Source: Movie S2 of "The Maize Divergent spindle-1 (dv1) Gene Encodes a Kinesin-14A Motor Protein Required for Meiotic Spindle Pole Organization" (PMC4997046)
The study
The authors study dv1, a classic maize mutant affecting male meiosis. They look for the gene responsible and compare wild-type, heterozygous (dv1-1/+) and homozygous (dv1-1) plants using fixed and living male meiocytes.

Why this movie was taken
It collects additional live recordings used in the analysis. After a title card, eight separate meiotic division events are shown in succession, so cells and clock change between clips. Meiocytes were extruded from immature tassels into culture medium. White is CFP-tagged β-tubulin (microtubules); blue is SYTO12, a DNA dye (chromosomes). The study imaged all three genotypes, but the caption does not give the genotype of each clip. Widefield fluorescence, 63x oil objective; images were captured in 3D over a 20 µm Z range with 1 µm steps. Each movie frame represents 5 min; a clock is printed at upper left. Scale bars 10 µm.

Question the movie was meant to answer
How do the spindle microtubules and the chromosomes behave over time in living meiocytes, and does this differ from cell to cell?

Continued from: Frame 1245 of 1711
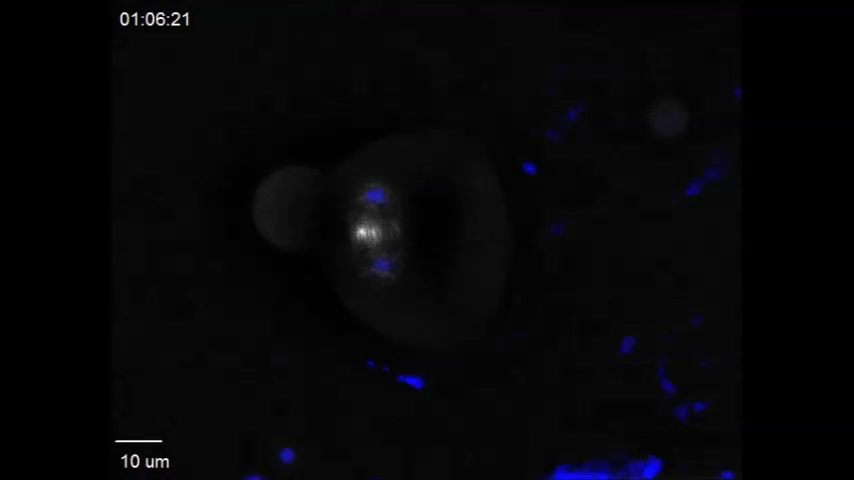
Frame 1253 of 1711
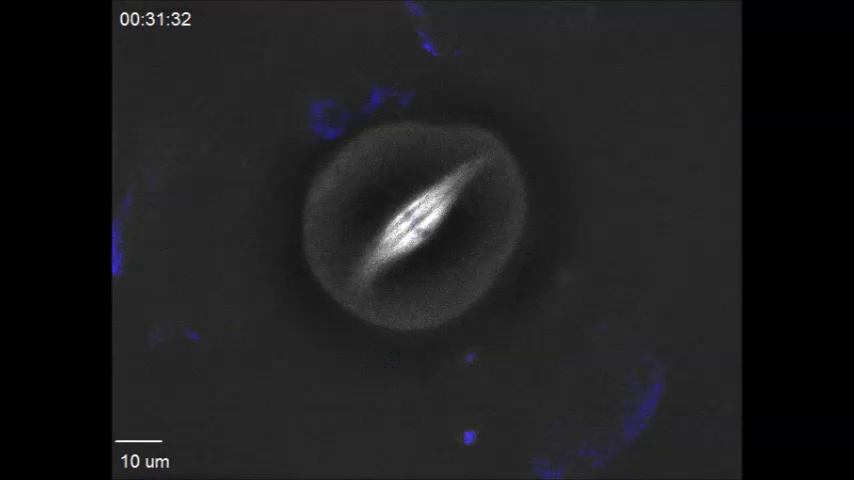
The fifth heterozygous meiocyte is in metaphase with a bipolar spindle already formed, so one normal copy of Dv1 has again allowed microtubules to gather toward two ends. The fourth cell's clip ended before its phragmoplast reached the cortex, leaving its partition unshown.

CFP-β-tubulin resolves into long bundles bulging to about 9 µm at the middle. One pole draws out to a thin tip near the cortex; the other is broader and fades, perhaps through tilt. SYTO12 is very weak, but its traces coincide with short gaps between bundles at mid-spindle, where chromosomes probably sit aligned and unseparated.

Counting its faint tails, this spindle spans about 40 µm of a 46 µm cell; the wild-type spindles, judged the same way, reached 27–32 µm in cells of 40–42 µm. The bright body alone differs less, about 33 µm against 24–29 µm, and a further wild-type cell in the companion recording reaches about 37 µm with its tails. Long spindles therefore overlap with the wild-type range. Reduced Dv1 might favour longer tails, but tilt, metaphase timing, cell size and flattening remain alternatives with so few cells.

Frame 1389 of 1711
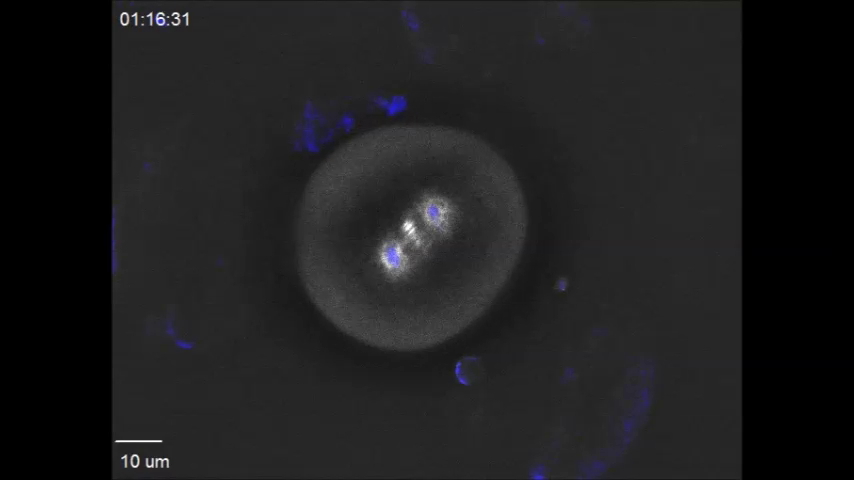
The fifth heterozygous meiocyte has separated its chromosomes quickly and begun a phragmoplast after holding metaphase for at least 20 min. While the chromosomes stayed aligned, the spindle's broader end drew out into a thin, curling tail, so its earlier diffuseness was tilt or temporary, not failed focusing.

Anaphase began after 0:51. By 1:01 two CFP-β-tubulin masses lay about 18 µm apart, joined by stretched bundles, and by 1:06 these had thinned while tubulin caps surrounded compact SYTO12 sets, with remnants of the curled tails beyond them. By 1:16 the tails and long bundles were gone and the sets were only about 13 µm apart. The second and fourth heterozygotes showed similar retreats of 4–5 µm, so recoil after interzonal fibres stop propping the sets apart is plausible; the axis also turned, so tilt may contribute.

Short, bright bundles now lie midway, strongest on one side, probably a young, lopsided phragmoplast. Haloes persist around both sets. One working Dv1 copy again permits separation.

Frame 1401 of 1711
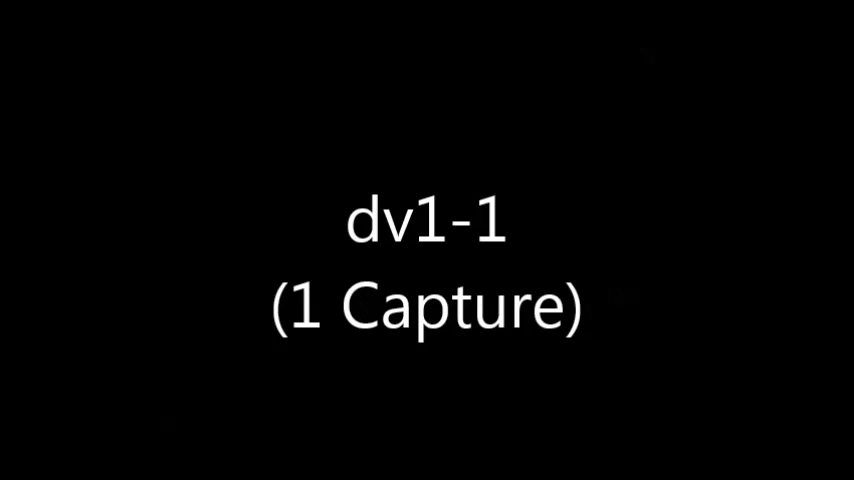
The last meiocyte comes from a homozygous dv1-1 plant, so it has no normal copy of Dv1 and tests what the spindle can do without it. The fifth heterozygous clip ended at its young phragmoplast, so in none of the five heterozygotes was the partition followed to completion.

If Dv1 helps draw minus ends together, this spindle should stay broad or split at its ends for many time points, beyond the passing bluntness and tilt seen in the other genotypes. It could still be bipolar and separate its chromosomes, because sorting microtubules into two directions and shortening kinetochore fibres are partly separate jobs from focusing poles. Poorly gathered poles might instead scatter each chromosome set or delay anaphase. dv1-1 may also retain some activity, and one cell cannot establish a typical mutant outcome. No mutant cell is in view yet, so none of this has been shown.

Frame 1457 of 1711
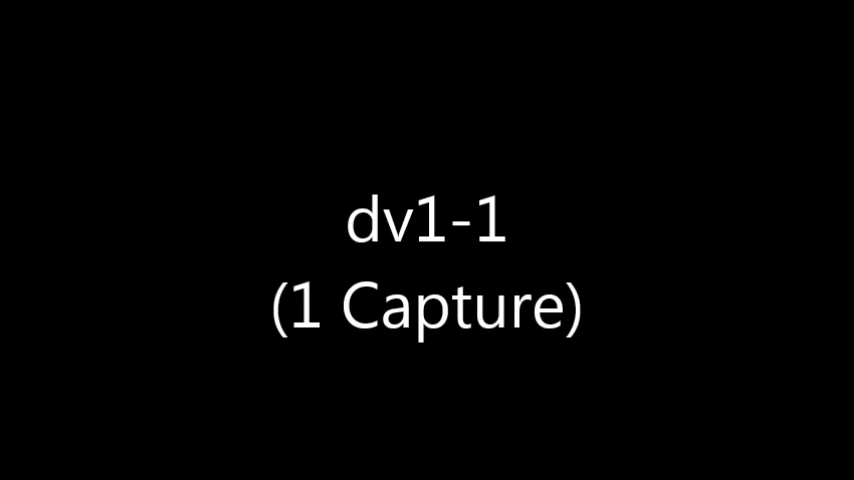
The homozygous dv1-1 meiocyte has still not appeared. The same card is being held, so this interval shows nothing about how its spindle forms or whether its poles gather. The predictions made for a cell without normal Dv1 are neither supported nor weakened.

The single capture does limit what can follow: two wild-type and five heterozygous cells already differed in spindle length, tilt and passing bluntness, so one mutant cell can show what is possible without normal Dv1, but not how often it happens. The most telling evidence would be ends that stay broad through both metaphase and early anaphase, when wild-type poles were tapered.

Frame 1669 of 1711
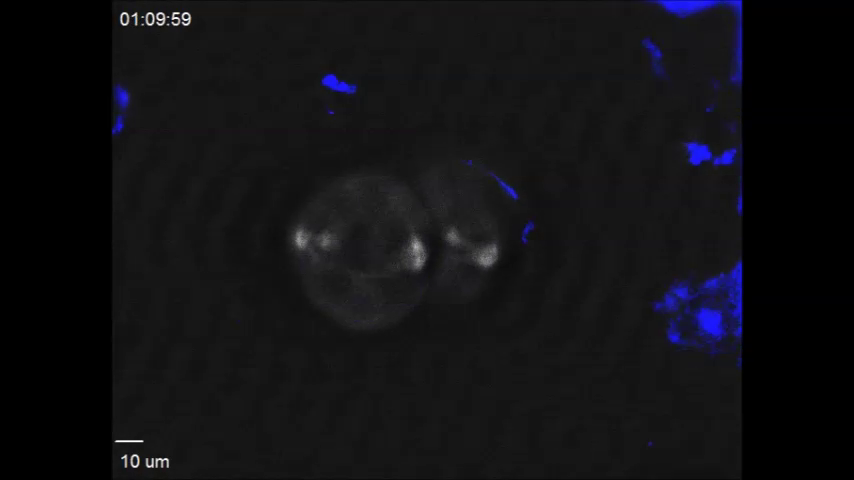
The larger homozygous dv1-1 meiocyte separates its chromosomes from a spindle with broad ends, then carries its phragmoplast to both sides of the cortex. At 0:00 its SYTO12 sets are already 14 µm apart in a CFP-β-tubulin column about 41 µm long. Both ends are about 7 µm wide just inside their tips, roughly twice the 3–4 µm of wild-type poles in anaphase, and they stay broad at 5 min, when the sets are 22 µm apart. This fits weak focusing without normal Dv1, as in Arabidopsis lacking the related motor ATK1 (PMC9380777), although lower magnification, tilt and a single spindle limit confidence. Broad ends do not stop separation. The sets fall back to 17–18 µm by 10–15 min, as in several heterozygotes, while the column is replaced by a compact midzone cluster.

That cluster becomes a disc about 18 µm wide at 20 min. By 35 min its bright edges span about 31 µm, and by 1:10 nearly 48 µm, as expected of a ring losing microtubules inside and adding them outside. Extra inner spots probably reflect an irregular or tilted rim. The sets drift over 30 µm apart before fading, perhaps as nuclei reposition.

The adjoining cell, still in metaphase at 0:00 with one wide, blunt end, forms its midzone array about 5 min later; whether it is a neighbour or meiosis-II sister is unclear. The partition itself is unlabelled.

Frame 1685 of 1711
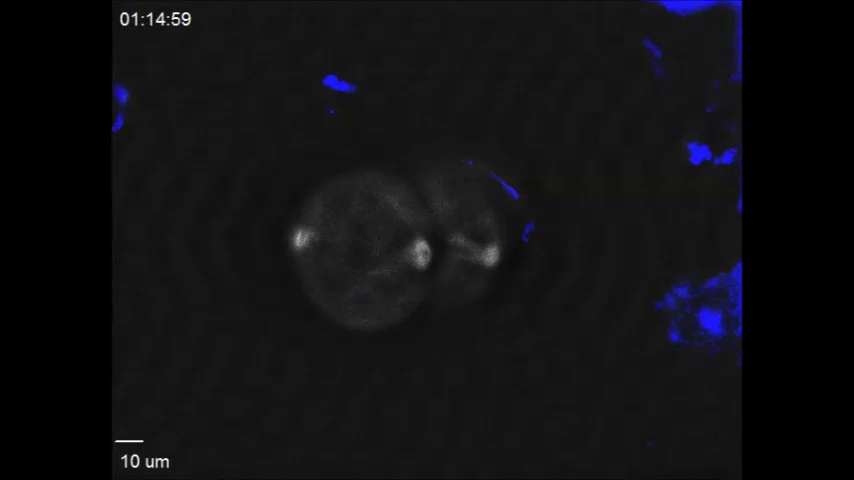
The larger dv1-1 meiocyte is finishing its phragmoplast expansion, clearing inner microtubules while the outermost ones remain at the cortex. The inner CFP-β-tubulin spot seen at 1:10 has gone by 1:15, leaving one compact cluster at each side. The cluster nearer the adjoining cell has moved out about 2 µm, so the array now spans roughly 50 µm, essentially the whole cell width. The inner spot was therefore probably a lagging part of an uneven rim, whose microtubules disassembled or left focus.

Faint fibres also cross the cytoplasm away from these clusters, perhaps the start of the cytoplasmic array that rebuilds after division.

In the adjoining cell, the outer cluster advances about 2 µm toward the far cortex while the inner one dims, with a weak band between them, so its expansion looks lopsided. Late cytokinesis thus proceeds without normal Dv1, but it reveals nothing about pole focusing, and the new wall itself remains unlabelled.

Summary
Maize meiocytes lack centrosomes, so their microtubules must gather into poles, align and separate chromosomes, then reorganise into a phragmoplast that guides the partition. Every cell entered view with its spindle or a later array already built, so pole formation was never recorded. In the first wild-type cell, anaphase was under way by 5 min, the chromosome sets were 16 µm apart by 10 min, and a midzone disc became two edges by 50 min, then dimmed short of the cortex. The second wild-type cell (clock from 5:07) separated similarly within 20 min. All five heterozygous cells separated their chromosomes: the first began anaphase between 1:01 and 1:11, the second between 0:00 and 0:05, the third probably after 5:17, the fourth between 0:36 and 0:41, and the fifth after 0:51. Each then began an apparent phragmoplast. The larger dv1-1 cell was in anaphase at 0:00 with broad spindle ends, reached a spacing of 22 µm at 5 min, and widened its phragmoplast from about 18 µm at 20 min to 50 µm at 1:15.

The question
The movie answers this partly. Cells shared a sequence: a bipolar spindle, most separation within about 10–15 min, loss of polar microtubules, then a midzone array (frames 213–361, 405–465, 529–725, 1253–1389, 1459–1669). They differed in spindle length, pole taper, chromosome retreat and phragmoplast symmetry (frames 841, 1073, 1245, 1389). Many differences occurred within as well as between genotypes, and tilt explains some of them. One normal Dv1 copy permitted separation in five cells, usually from tapered spindles. The larger dv1-1 cell kept both ends about 6–7 µm wide through early anaphase, against 3–4 µm in wild type (frames 1459–1486). This supports weaker pole focusing without normal Dv1, which other work places among the kinesin-14A motors that draw poles together (PMC9380777). Separation and phragmoplast growth still proceeded. With one capture, its metaphase unseen, the movie cannot show how often this happens.

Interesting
1. Four heterozygous spindles spanned most of the cell, about 32–47 µm counting faint tails, against 27–32 µm in wild type here (frames 405, 529, 742, 1156, 1253). A companion wild-type recording reaches about 37 µm, so the ranges overlap. Reduced Dv1 may weaken inward forces, but confidence is low. Pole-to-pole length could be measured in 3D, matched for stage and cell size, in many sibling plants.

2. Chromosome sets in the second, fourth and fifth heterozygotes and the larger dv1-1 cell moved apart, then retreated by 4–5 µm (frames 772–787, 1204–1231, 1360–1390, 1477–1507); wild-type sets retreated by less than 2 µm. All four cells had spindles spanning most of the cell. Stretched interzonal bundles may prop the sets apart until they disassemble. The retreat is fairly certain, its cause and link to genotype much less so. Tracking in 3D would exclude tilt, and laser-cutting the bundles should trigger early recoil.

3. Phragmoplasts often formed off-centre or grew unevenly (frames 841, 1245, 1389, 1685), so the nearer cortex might be reached first, as in polarised cytokinesis known from other plant cells. Confidence is moderate for asymmetry, low for its purpose. A cell-plate dye with faster 3D imaging could show where the partition first attaches.

